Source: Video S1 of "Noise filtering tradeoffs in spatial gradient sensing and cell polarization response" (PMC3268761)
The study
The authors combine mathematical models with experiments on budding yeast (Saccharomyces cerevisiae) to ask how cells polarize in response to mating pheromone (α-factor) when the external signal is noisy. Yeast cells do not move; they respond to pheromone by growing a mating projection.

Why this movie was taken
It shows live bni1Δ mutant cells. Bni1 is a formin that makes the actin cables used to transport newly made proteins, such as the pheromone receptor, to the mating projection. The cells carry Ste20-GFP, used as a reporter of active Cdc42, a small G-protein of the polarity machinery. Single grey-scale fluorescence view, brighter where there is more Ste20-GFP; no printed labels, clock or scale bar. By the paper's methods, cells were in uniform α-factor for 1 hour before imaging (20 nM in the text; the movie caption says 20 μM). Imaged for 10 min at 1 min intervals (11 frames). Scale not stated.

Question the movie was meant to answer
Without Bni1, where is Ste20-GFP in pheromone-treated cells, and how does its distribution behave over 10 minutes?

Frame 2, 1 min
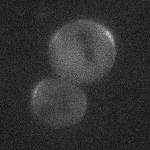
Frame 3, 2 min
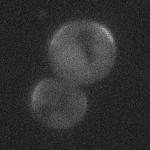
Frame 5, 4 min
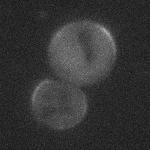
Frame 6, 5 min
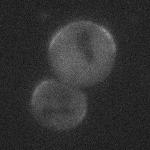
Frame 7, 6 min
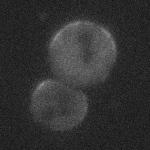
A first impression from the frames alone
Slow handover of polarity to a rival site after several minutes of coexistence. Seen: a faint Ste20-GFP rim appears on the opposite shoulder by 1 min, coexists with the leading crescent, nears parity at 5-6 min, leads at 7 min and is a sharp band at 10 min while the first site is only a trace. The two stay roughly a third of the circumference apart. Established: at budding, competition between Cdc42 clusters usually resolves quickly, whereas pheromone-treated cells can have clusters that relocate. Inference: coexistence for about 5 min followed by reversal suggests near-balanced competition in which the incumbent weakens, for example by negative feedback or by pheromone-driven Cdc24 recruitment seeding rivals. It could also be one half-cycle of a slow anticorrelated oscillation between two preferred sites. Ten minutes cannot separate a one-way switch from an oscillation.

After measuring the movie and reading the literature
Polarity cap swaps shoulders, as the paper reports
In one yeast cell lacking the formin Bni1 and exposed to mating pheromone, a patch of the Cdc42 marker Ste20-GFP fades on one side over ten minutes while another grows about 105 degrees away, an event the paper already shows and marks with arrows.

Three tests that the proposed mechanism needs cannot be run: 3D imaging, a longer recording and a wild-type comparison movie. What follows concerns one handover in one of two cells.

Budding yeast in pheromone normally gather active Cdc42 at one place. These cells lack Bni1, which builds the actin cables that reinforce it. On the larger cell, rim Ste20-GFP relative to cytoplasm falls at the upper-right cap from 1.14 at the start to 0.51 at 6 min and 0.20 at 10 min. The upper-left cap is separate by 1 min, reaches 0.52 at 6 min and 1.07 at 10 min. The peaks are 99-114 degrees apart while both can be measured. The first reader's description is therefore confirmed. The smaller cell also has two sites but no lasting handover.

Several measurements complicate the picture. Two of the eleven frames are exact copies. The new site dips at 4 and 9 min. At 6 min the cortex between the sites is brighter than either, and the sum of the two sites varies from 0.62 to 1.05, so a tidy exchange between two sites is not shown. The vacuole tilts by about 21 degrees and the cell interior changes, mostly after 5 min, when the handover occurs. Simple rotation is rejected: the best in-plane estimate is about 10 degrees clockwise, against about 105 degrees counter-clockwise for the signal. Tumbling or focal movement is not excluded.

I read this as unstable polarity with several sites in this cell (65%). A travelling cap (15%) and 3D movement (15%) remain. That the sites compete for a shared pool, and that loss of Bni1 is the reason, is inference. Negative feedback and Cdc24 recruitment are untested, and one crossing cannot separate a switch from an oscillation.

The source paper already reports the event. Figure 4B shows these same cells with arrows on the first cap at 0 min and the new cap at 10 min. Its legend gives multiple shifting regions in 14 of 20 bni1Δ cells and a constant region in all wild-type cells. The video caption says the same. The supplementary figures concern the model and the gradient dye.

Other work covers the wider behaviour: Ste20-GFP relocation in uniform pheromone, cluster coexistence averaging 1.5 or 7 min in budding strains, and the indecisive phase of mating cells. What remains new is a one-cell time course with a crossover at 6 min and a briefly occupied middle arc, a small refinement.

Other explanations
(1) One cap travelling along the cortex, or travel mixed with handover: for, the intermediate arc is brightest at 6 min; against, B is a separate peak from 1 min while A is strong. 0.15.
(2) Whole-cell rotation or caps passing through the focal plane: for, single view, and the vacuole tilts about 21 deg with interior correlation falling to 0.65, mostly after 5 min; against, the in-plane rotation estimate is only about 10 deg and is clockwise, while the signal moves about 105 deg counter-clockwise (estimator recovered an imposed 20 deg turn), and focus measures have no trend. Simple in-plane rotation is rejected; tumbling or focal change is not excluded. 0.15.
(3) Half-cycle of a regular two-site oscillation: 1 crossing cannot separate it from a switch. 0.05.
(4) Bleaching, drift or display scaling: rejected.

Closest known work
Nearest: PMC3268761 (opened, the source): same cells and same event, arrowed; only the per-site intensities, the 6-min crossover and the occupied middle arc are left as new, from one cell.
PMC3723497 (opened): Ste20-GFP shifts to a new site in isotropic 100 nM α-factor; differs in using Ste20-GFP/Spa2-mCherry cells, longer exposure, and Bni1 not being the perturbation there.
PMC4728132 (opened): cluster coexistence averages about 1.5 min in controls and about 7 min in slow-exchange strains; clusters relocate after actin loss; differs in rsr1 budding cells without pheromone.
PMC10569529 and PMC9027094 (opened): erratic multi-cluster indecisive phase in mating cells; differs in mating partners and no bni1Δ.
PMC7328677 (opened): review of delayed negative feedback and wandering Cdc42.

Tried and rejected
Bleaching, drift and circle-fit error. In-plane rotation, wrong direction and too small. Defocus: no trend in two measures, but not excluded in 3D given the vacuole change. Strict two-site seesaw. Conserved A+B total: not supported, 0.62-1.05. A-B correlation as sign of oscillation. Small cell as a second handover: no. Literature search for bni1Δ site mobility in pheromone: nothing closer. My first report said the vacuole kept its orientation and called the two trends monotonic; both were wrong and are corrected here.

